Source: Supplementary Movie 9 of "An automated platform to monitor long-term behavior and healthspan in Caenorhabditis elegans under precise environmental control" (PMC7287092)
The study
The authors built HeALTH, an automated system that houses single C. elegans in microfluidic chambers, controls temperature and bacterial food, and films each animal repeatedly through adult life. They compare genotypes, food levels and temperatures.

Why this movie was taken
It is one of three examples (Movies 7-9) of wild-type (N2) worms at the low food level. One worm is alone in a circular chamber 1.5 mm across, with bacterial suspension flowing through. It was kept at 20 °C and OD600 10 from L4 to Day 1 adult, then at 25 °C and OD600 2.5 from Day 2. Single panel, monochrome camera, red LED light, no fluorescent marker. Short clips from successive ages are joined; the printed label gives the stage (L4, then day of adulthood). The system records 10 s clips at 14 frames per second; the movie plays at twice the speed. Time between clips is not continuous. No scale bar.

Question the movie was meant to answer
What do the posture, movement and appearance of one individual look like at successive ages under this food condition?

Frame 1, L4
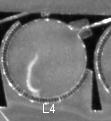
The system is a single wild-type hermaphrodite, a nematode whose whole behaviour runs on a small neuromuscular circuit. Ninety-five body-wall muscle cells lie in four longitudinal strips beneath an elastic cuticle. Cholinergic motor neurons contract one side while GABAergic neurons relax the opposite side, so bends travel along the pressurised body. The pharynx pumps bacteria from the flowing suspension into the intestine, which absorbs nutrients and stores fat. In other studies, ageing worms slow down as motor-neuron transmission weakens and muscle later deteriorates. The movie follows this individual to show how its posture, movement and appearance change with age. From Day 2 it gets less food and a warmer temperature together, so this movie alone cannot separate those effects from age.

Now the worm is in L4, the last larval stage, still on plentiful food at 20 °C, when the gonad and vulva are normally finishing development. Its slim body, roughly 0.9 mm long judged against the chamber, bends strongly near one end and gently the opposite way toward the other, as expected if muscle on opposing sides is active along its length. That fits a swimming or crawling stroke, though one frame cannot show motion. The body scatters light evenly, and head and tail cannot be told apart.

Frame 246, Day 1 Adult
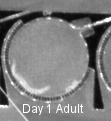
The worm has become a larger adult while still on plentiful food at 20 °C, so growth and maturation, not the later food and temperature shift, account for its new form. As an L4 it swam actively: its body switched again and again between broad C-shapes facing opposite ways, with hooks and S-shapes in between, and it moved across the lower part of the chamber, confirming working alternation of dorsal and ventral muscle.

By Day 1 it is about 1 mm long and clearly thicker. The widest, brightest part is mid-body, where a filling uterus and enlarged gonad would normally lie, although eggs cannot be resolved. It now stays along the wall, lifting and bending one end inward while the rest barely shifts. This resembles dwelling, a low-movement feeding state that other studies link to serotonin and ample food; early muscle failure is unlikely at this age. The separate stationary bright patch on the wall may be clumped bacteria or laid eggs.

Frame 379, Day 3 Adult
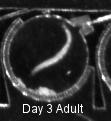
The worm keeps its motor control through the change to scarcer food and 25 °C. On Day 2 its rear or front half, it is unclear which, runs into a large, irregular aggregate while the free end hooks to one side, straightens, briefly bends the other way and hooks again. Opposing muscles there are clearly being driven in turn. Late in the clip the two lobes of the mass shift and reshape as the worm bends, and a slender strand, probably the worm's other tip, shows below it near the wall. The body therefore probably threads right through the mass and pulls it along, so the clump may be restraining the worm as well as feeding it. Day 2 is normally near peak egg laying, so eggs could also be trapped there, but none can be resolved. The darker surroundings fit a thinner, less scattering suspension, though lighting may contribute.

By Day 3 the worm is free in a long, shallow S, and only smaller deposits remain on the wall; flow or its movement probably broke up the mass. Now about 1.2–1.3 mm long, it has kept growing, and its smooth outline shows no obvious deterioration. Low food often favours roaming, but this single posture cannot show that it has switched to that state.

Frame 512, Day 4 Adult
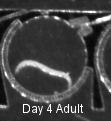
On Day 3 the worm bends its whole body without pause, so its motor circuit and muscle still work well on scarce food at 25 °C. Its body repeatedly reverses curvature, from a shallow S to a broad C and then the opposite C, so muscles on both sides are being driven in turn along much of its length. This whole-body flexing contrasts with Day 2, when only the free end moved freely. One full cycle seems to take about 4 s, nearer to a slow crawl than to the roughly two strokes per second of young-adult swimming in other studies, unless faster strokes fall between the frames examined. A worm this long nearly spans the chamber, so confinement may slow it. It gains little ground, with one end staying near the chamber wall beside the channel opening. Low food may favour such activity, but this does not prove roaming.

In the Day 4 clip, it lies elsewhere in a deeper S, with one end sharply bent at the wall, so it remains flexible. Its length, about 1.3 mm, has hardly changed, suggesting that growth is slowing. The large wall deposit has gone, probably flushed away. The small bright point beside the bend is a speck fixed in the chamber, already there on Days 2 and 3, not part of the body.

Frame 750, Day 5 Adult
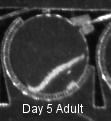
The worm is still strong on Day 4 but makes much smaller movements in the Day 5 clip. On Day 4 activity builds within the clip: for the first few seconds mainly the tapered end at the wall swings from side to side, then larger bends sweep through the rest of the body, turning an arch through an intermediate S into the opposite broad curve. Muscle on both sides is therefore still driven in turn, and bends passing on from the wall end fit proprioceptive coupling between motor neurons. That end stays at the wall, which may limit the worm's progress.

By Day 5 it stretches across the chamber with an end near the wall on each side. One end hooks and straightens while the mid-body bow shifts only slightly. Nerve and muscle still respond there, so this could be dwelling or rest, wall contact limiting the stroke, or an early motor decline, which 25 °C would be expected to hasten; one short clip cannot decide. Length stays near 1.3 mm, consistent with growth levelling off. A new wall deposit is probably bacteria, possibly eggs.

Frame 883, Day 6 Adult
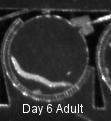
The worm still forms coordinated bends on Day 6, but in this clip it reshapes its body in place and hardly travels. It begins as an S, with the end near the channel-side wall held fairly straight. That end then curls the opposite way, and the new bend shifts a short distance toward mid-body as the mid-body arch flattens. Muscle contraction there has probably switched sides, with proprioceptive coupling between motor neurons passing the bend along, although the wall may also be deflecting the tip. The change is quickest mid-clip, then the posture nearly settles.

This second subdued clip makes the contrast with Days 3–4 more consistent. It could reflect a resting or dwelling bout as easily as early motor decline. The worm's smooth outline and length, still about 1.3–1.4 mm, show no obvious wasting. It has changed position since Day 5, so it can still relocate between recordings. The Day 5 deposit is gone and a smaller one sits elsewhere on the wall, suggesting loose bacterial material.

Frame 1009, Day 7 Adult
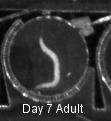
The worm has stopped visible movement in this clip. It holds the same S, with one sharp bend, throughout, and neither end hooks or sweeps. One end is free in open fluid, so wall contact, a possible limit on Days 5 and 6, does not easily explain this stillness.

A quiescent bout is plausible: in another study, adult worms in microfluidic chambers fell into sleep-like bouts lasting minutes, and slept more when food was absent or the temperature was raised to 25 °C [PMC6834590]. Such a bout would easily outlast this short clip. Age-related weakening of neuromuscular drive, hastened by 25 °C, could make such pauses longer or more frequent. Death cannot be excluded, because pharyngeal pumping is unresolved and nothing tests the worm's response. Its new position probably reflects movement since Day 6, but flow could have carried it.

The body keeps a smooth outline and a length near 1.3 mm, so movement has fallen without obvious wasting. Only later movement can show whether this pause is reversible.

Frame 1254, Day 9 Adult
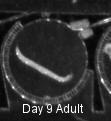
The worm is alive and has recovered from the Day 7 pause, so that stillness was a reversible quiescent bout, not death. On Day 8 one end leaves the wall and curls from nearly straight into a deep bend, while the hooked end first tightens and then opens by about 0.2 mm. The deep bend lasts to the end of the clip, with only the tip straightening out. Motor neurons can still drive large contractions at both ends, but little of the bend passes along the body.

On Day 9 the middle of the body stays nearly straight while the ends work. The end near the wall flips from one side to the other in under a second at the start, then holds that bend. The other, finely tapered end swings repeatedly: it hooks strongly to one side, straightens, bends to the opposite side, swings back and bends over again. Steady flow alone would not easily reverse it, so muscle on both sides of each end probably still works. In other studies, ageing worms often keep head or tail movements after whole-body travel fades, probably through weaker neuromuscular transmission and muscle decline; a resting bout remains possible. Length stays near 1.3 mm, but the body surface looks patchier and less even, perhaps from cuticle or tissue ageing, though lighting may contribute.

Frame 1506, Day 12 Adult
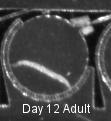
The worm can still bend much of its body at Day 11, so the stiffness on Day 9 was not a fixed loss of motor control. On Day 10 it shows no clear movement, lying along the wall, which probably supports its curve. This resembles the Day 7 pause, and it again ends in activity. On Day 11 the free end hooks over a nearly straight body; then a broad bend lies further along, and finally an opposite bend forms behind it, making a deep S. This suggests that motor neurons are passing alternating contractions along the body. That end tapers finely, so it could be the tail in a reversal, or the head in forward swimming.

The worm gains little ground, so age may be making whole-body activity more intermittent before muscle capacity is lost. On Day 12 it holds a shallow arch between two parts of the wall; one posture cannot distinguish rest from weakness. Its length, roughly 1.2–1.3 mm, shows no clear shrinkage, but its surface remains uneven.

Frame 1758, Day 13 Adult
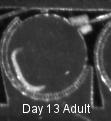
The worm can still bend both ends strongly on Day 13, after another pause. On Day 12 it holds the same shallow arch throughout the clip, like the Day 7 and Day 10 pauses, and again the pause proves reversible. By Day 13 it lies along another part of the wall, most likely because it moved, although flow could have carried it.

During the first few seconds the finely tapered free end tips outward, toward the wall, and then straightens as the body settles closer to the wall. After a quieter spell, that end bends inward, away from the wall, and within about a second the opposite end curls inward too, turning a gentle curve into a deep C with a straighter mid-body. The free tip has therefore bent to both sides, so opposing muscles still take turns there, while the final C puts two separate regions of the same side under contraction. This could be the start of a swimming stroke or a turn. The sudden switch from quiet to a strong bend suggests that initiating movement, more than muscle capacity, limits activity here, through quiescence, age-related decline or both. Length stays near 1.2–1.3 mm, without clear shrinkage.

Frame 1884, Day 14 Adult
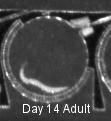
The worm still coordinates muscle along its whole body on Day 14, passing alternating bends from one end to the other. It starts curled to one side into a nearly closed ring, then opens through a U into an S. A new bend starts at the finely tapered end, deepens and shifts toward mid-body, while the previous opposite bend moves ahead of it and flattens near the other end, which comes to rest by the wall. A further bend then forms behind it at the tapered end. This ordered spread supports proprioceptive coupling between motor neurons and shows alternation along the body, where Day 13 showed it only at one tip.

The head cannot be identified. The long, faint taper suggests a tail, which would make this a reversal, normally driven by AVA interneurons and A-type motor neurons. However, the nearly closed ring resembles the omega turn that in other studies precedes forward movement, and the same end has led the bends before, so it could instead be the head swimming forward. Each bend takes about 3 s to reach mid-body, far slower than typical young-adult swimming, and yields little travel. Weaker neuromuscular drive with age is likely, but wall contact or low arousal could also slow it. Length shows no clear shrinkage.

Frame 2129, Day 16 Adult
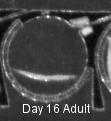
The worm has gone from slow, whole-body bending on Day 14 to two clips without any resolved bending. On Day 15 it spans the chamber in a shallow arch and rocks slightly about its middle: its ends swing about 20–30 µm one way within 2 s, swing back past the start and settle, while the bow keeps its depth of about 0.13 mm. Turning without bending fits flow nudging a passive body, or a tip pushing on the wall, better than a muscle stroke. On Day 16 it holds another shallow arch and not even rocking is seen. Both ends are nearly straight, suggesting that muscle on neither side is strongly contracted. Sleep-like quiescence, failing neuromuscular drive or a mixture could produce this. Earlier pauses proved reversible, but wild-type worms at 25 °C often die around this age, so death on Day 16 cannot be excluded. The change of position between clips may reflect movement, or flow may have carried the worm.

Its length stays near 1.3 mm, without clear shrinkage. A small bright bump now sits at mid-body, where the vulva lies. It may be vulval tissue protruding, as reported in other ageing worms, or an egg or attached debris; while the worm is still, these cannot be distinguished.

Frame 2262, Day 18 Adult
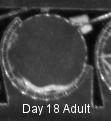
The worm still makes small muscle-driven adjustments on Day 17, so it was very probably alive on Day 16. Its shallow arch has been replaced by a deeper, peaked one, consistent with stronger contraction along the inner side. During the clip, the peak lowers slightly, while one end near the wall first bends more steeply, then flares slightly the other way and nearly settles. Flow might nudge that end, but local muscle activity is likelier. With no large stroke passing along the body, the movement suggests weak or infrequent motor drive, though wall contact and quiescence could contribute.

By Day 18 the worm lies against the wall in a shallow, wavy posture, and one frame cannot show whether it is moving. Patchy material now lines nearby wall, probably bacteria settling where the worm rarely stirs the fluid, and it obscures the body's edge and length. The Day 16 mid-body bump does not clearly protrude on Day 17, which weakens the case for a persistent vulval protrusion, although body rotation could hide it.

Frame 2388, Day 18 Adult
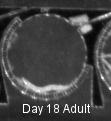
The worm shows no visible movement on Day 18: it holds the same shallow, wavy posture against the wall throughout the clip, without even the small end adjustments seen on Day 17. Its body-wall muscle is therefore producing no resolvable bend, either because motor neurons are not driving it or because aged muscle can no longer respond.

A quiescent bout is still possible, since the Day 7, 10 and 12 pauses all ended in activity, but death is now a serious alternative at this age and 25 °C. Pharyngeal pumping cannot be resolved, and nothing in the clip tests for a response. The retained bends do not prove active muscle tone, because the wall, nearby deposits or a stiffened body could hold them. The body still scatters light strongly and has not obviously collapsed, so advanced decay is unlikely, but a recent death would look much the same. Only later movement could settle it.

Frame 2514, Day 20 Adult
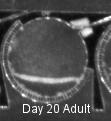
The worm shows no resolvable movement on Day 19, but its body has changed shape between recordings, so it was probably still capable of occasional muscle activity after Day 18. The wavy posture has become nearly straight, with one end curving along the wall, and it holds that shape throughout the clip. By Day 20 it lies away from most of the wall deposits, in a shallow bow touching the wall only near its ends.

A rare bout of motor drive between recordings could explain this, as after earlier pauses. However, flow could also shift a limp or dead body, and loss of muscle contraction would let the elastic cuticle straighten it, so the new postures do not prove life. The earlier wavy shape was evidently not a permanently stiffened form. With length still near 1.3 mm and a continuous, strongly scattering outline, the body shows no obvious collapse; movement within the Day 20 clip would be stronger evidence of survival.

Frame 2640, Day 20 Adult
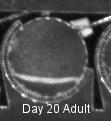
The worm shows no resolvable muscle-driven movement in the Day 20 clip, so the stronger evidence of survival is missing. It keeps the same shallow bow throughout, and neither end hooks or lifts. Its mid-body lies in open fluid and should be free to bend, so wall contact alone does not explain the stillness. Either motor neurons are sending little drive or aged muscle no longer responds.

Day 17 remains the last clip with visible movement, and Days 18, 19 and 20 are all still. Earlier pauses ended in activity by the next clip or two, so a longer run makes death or near-complete paralysis more likely than ordinary quiescence. The flow does not visibly shift the body here, which slightly favours the worm having moved itself since Day 19, but a stronger pulse between recordings could have carried it. The continuous outline, about 1.3 mm long, shows no obvious decay, so a living but immobile worm is still possible.

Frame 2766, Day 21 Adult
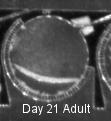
The worm makes no resolvable movement within the Day 21 clip, the fourth still day in a row, but its body has been repositioned since Day 20. One end now sits about 0.1–0.2 mm farther along the wall while the other has hardly shifted, and the bow is slightly deeper on that side. A brief, weak contraction between recordings could do this, but so could flow pivoting a limp body about its fixed end. The change therefore does not prove survival, and death or near-complete paralysis remains likely.

A small bright point has appeared on the outer edge of the body, somewhat off mid-body. It recalls the Day 16 bump and could be vulval tissue brought into profile by body rotation, or attached debris. The body remains continuous, smooth-edged and about 1.3 mm long, with no obvious decay. Patchy wall deposits beside it persist, consistent with bacteria settling where the worm no longer stirs the fluid.

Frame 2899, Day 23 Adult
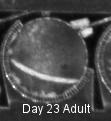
The worm shows no resolvable muscle-driven movement on Day 22, a fifth still clip in a row, and by Day 23 it lies in almost the same place and shallow bow. Between Days 21 and 22 one end shifted slightly farther along the wall and the bow flattened, which weak muscle activity or flow on a limp body could explain. The nearly unchanged posture on Day 23 removes even that ambiguous sign of activity, making death or near-complete paralysis still more likely, although one Day 23 frame cannot test movement.

Cloudy patches now extend into the open chamber and keep their pattern through the Day 22 clip, so they are probably bacteria stuck to a chamber surface, where the worm no longer sweeps them away. The Day 21 bright point is no longer evident, favouring loose debris over vulval tissue, unless the body rotated. The body remains continuous and about 1.3–1.4 mm long, without obvious collapse.

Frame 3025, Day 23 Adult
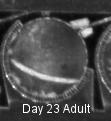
The worm makes no resolvable movement throughout the Day 23 clip, the sixth still clip in a row. It keeps its shallow bow, neither end hooks, and the mid-body in open fluid does not flex, so body-wall muscle is producing no detectable stroke. With almost no change in posture since Day 22 either, death is now the likeliest explanation, although near-complete paralysis with some surviving cells cannot be excluded without a touch test or a view of pharyngeal pumping.

In other automated lifespan studies, death is usually dated back to the last movement or posture change. By that logic, Day 17 is the last movement seen here, while the repositioning up to Day 22 remains ambiguous because flow could have caused it.

The smooth, continuous body is weak evidence for life, since the tough collagen cuticle can hold a dead worm's outline after internal tissues begin to break down. The surrounding cloudy deposits also stay in place, showing that the worm is not disturbing them.

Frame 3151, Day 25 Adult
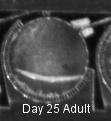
The worm shows no resolvable movement throughout the Day 24 clip, the seventh still clip in a row, but it was repositioned beforehand and looks different again by Day 25. Between Days 23 and 24 both ends slid about 0.1–0.2 mm in the same sense around the wall, while the shallow bow changed only modestly. Flow turning a limp or dead body could do this; a rare contraction between recordings cannot be excluded.

By Day 25 the body narrows more sharply at one end, its surface is less even, and its visible length is nearer 1.2–1.25 mm. Internal tissue loss beneath the cuticle could explain this, but so could body rotation or a faint, unseen tip. A slight mid-body peak on the outer edge recalls the Day 16 bump and may be vulval tissue brought into profile. Nearby deposits have also been rearranged, favouring a flow disturbance. Death remains likeliest, although one Day 25 frame cannot test movement.

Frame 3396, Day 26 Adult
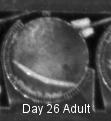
The worm shows no resolvable muscle activity in the Day 25 clip, the eighth still clip in a row, and none so far on Day 26, yet it was turned between the two. Both ends slid about 0.15–0.2 mm around the wall in the same sense while the body kept nearly the same shallow bow. A whole body turning with so little change of shape fits flow swinging a limp or stiffened corpse better than a swimming stroke, which would leave new bends; a rare contraction cannot be excluded. Death remains likeliest.

The mid-body peak, though flatter on Day 26, kept its place along the body, so it is part of the worm or stuck to it, which modestly supports vulval tissue. A bright spot nearer one end also travelled with the body and could be dense tissue or attached material. Visible length stays near 1.2 mm, making real shrinkage somewhat more plausible. Deposits mostly stayed put, probably because they adhere to the surfaces while the worm does not.

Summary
The worm moves when motor neurons contract body-wall muscle on one side and relax the other, and proprioceptive coupling passes each bend along a pressurised, cuticle-covered body. At L4 it was about 0.9 mm long and swam freely, flipping between opposite C-shapes. It thickened by Day 1, and on Day 2 mainly its free end moved while the rest ran through a large aggregate. It reached about 1.3 mm and made large whole-body bends on Days 3–4, despite scarcer food and 25 °C. From Day 5 its movements became smaller or more local, and it was still on Days 7, 10 and 12. Each pause reversed: it made deep bends on Days 8, 11 and 13, and a slow whole-body wave on Day 14. On Day 15 it only rocked without bending, on Day 16 it was motionless, and Day 17 was the last clip with visible bending. From Day 18 no muscle-driven movement was resolved. Its posture and position still changed between recordings, but flow could explain that. Death is likeliest by the end, at an uncertain date; the authors describe these movies as running to the end of lifespan, so it may have survived well past Day 17.

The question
The movie answers the question partly. Posture and overall movement are clear. The young worm makes hooks, S-shapes and broad C-shapes (L4, Days 3–4). In mid-life it alternates stillness with local or slow bending (Days 5–14; the Day 6 and Day 14 frames show that S-shapes persist, and Day 14 begins in a nearly closed ring). Later it holds shallow bows (Days 15–16, 20–26), interrupted by the Day 17 adjustment. Appearance is only partly answered: growth, a less even surface and possible slight late shortening are visible, but eggs, pharynx and internal tissues are not resolved. Short clips cannot measure daily activity or date death. One worm, with food and temperature changed together, cannot reveal what caused the decline. Two other worms on the same food (Movies 7 and 8) also met large aggregates on Days 2–3 and ended in several motionless clips, though one still moved clearly on Day 19.

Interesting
1. Pauses came before lasting immobility, and strong bends returned after them. Initiation of movement, through sleep-like quiescence or weak motor drive, may fail before muscle capacity. In another study, adult worms in microfluidic chambers slept in bouts of minutes, and more so at 25 °C and without food [PMC6834590]. The recovery is clear but its cause is not. Continuous filming, mild vibration or light stimuli, and calcium imaging of the sleep-active RIS neuron with body-wall muscle could test this.

2. On Days 11 and 14 a bend took several seconds to spread from the same kind of finely tapered end. If that is the tail, these are slow reversals; if it is the head, slow forward swimming. The spread is fairly certain; its direction relative to the head is not. Head markers, wave-speed measurements with age, and imaging of AVA and A-type motor neurons would help.

3. A still clip is weak evidence of death. The worm in Movie 8 was still or nearly so in each clip from Day 20, yet it took up sharp new L-shaped bends between recordings on Days 22–24, as expected if it was alive; other work also finds that worms barely move in their last days [PMC7660079]. From Day 20 the present worm shows no such new bends: it keeps a shallow bow and is turned back and forth by up to about 15°, which fits a cuticle-supported corpse moved by flow, while lost stirring may let bacteria settle. Confidence is moderate. Touch or vibration tests, pharyngeal imaging, death-dye staining and known dead worms under the same flow could test it.

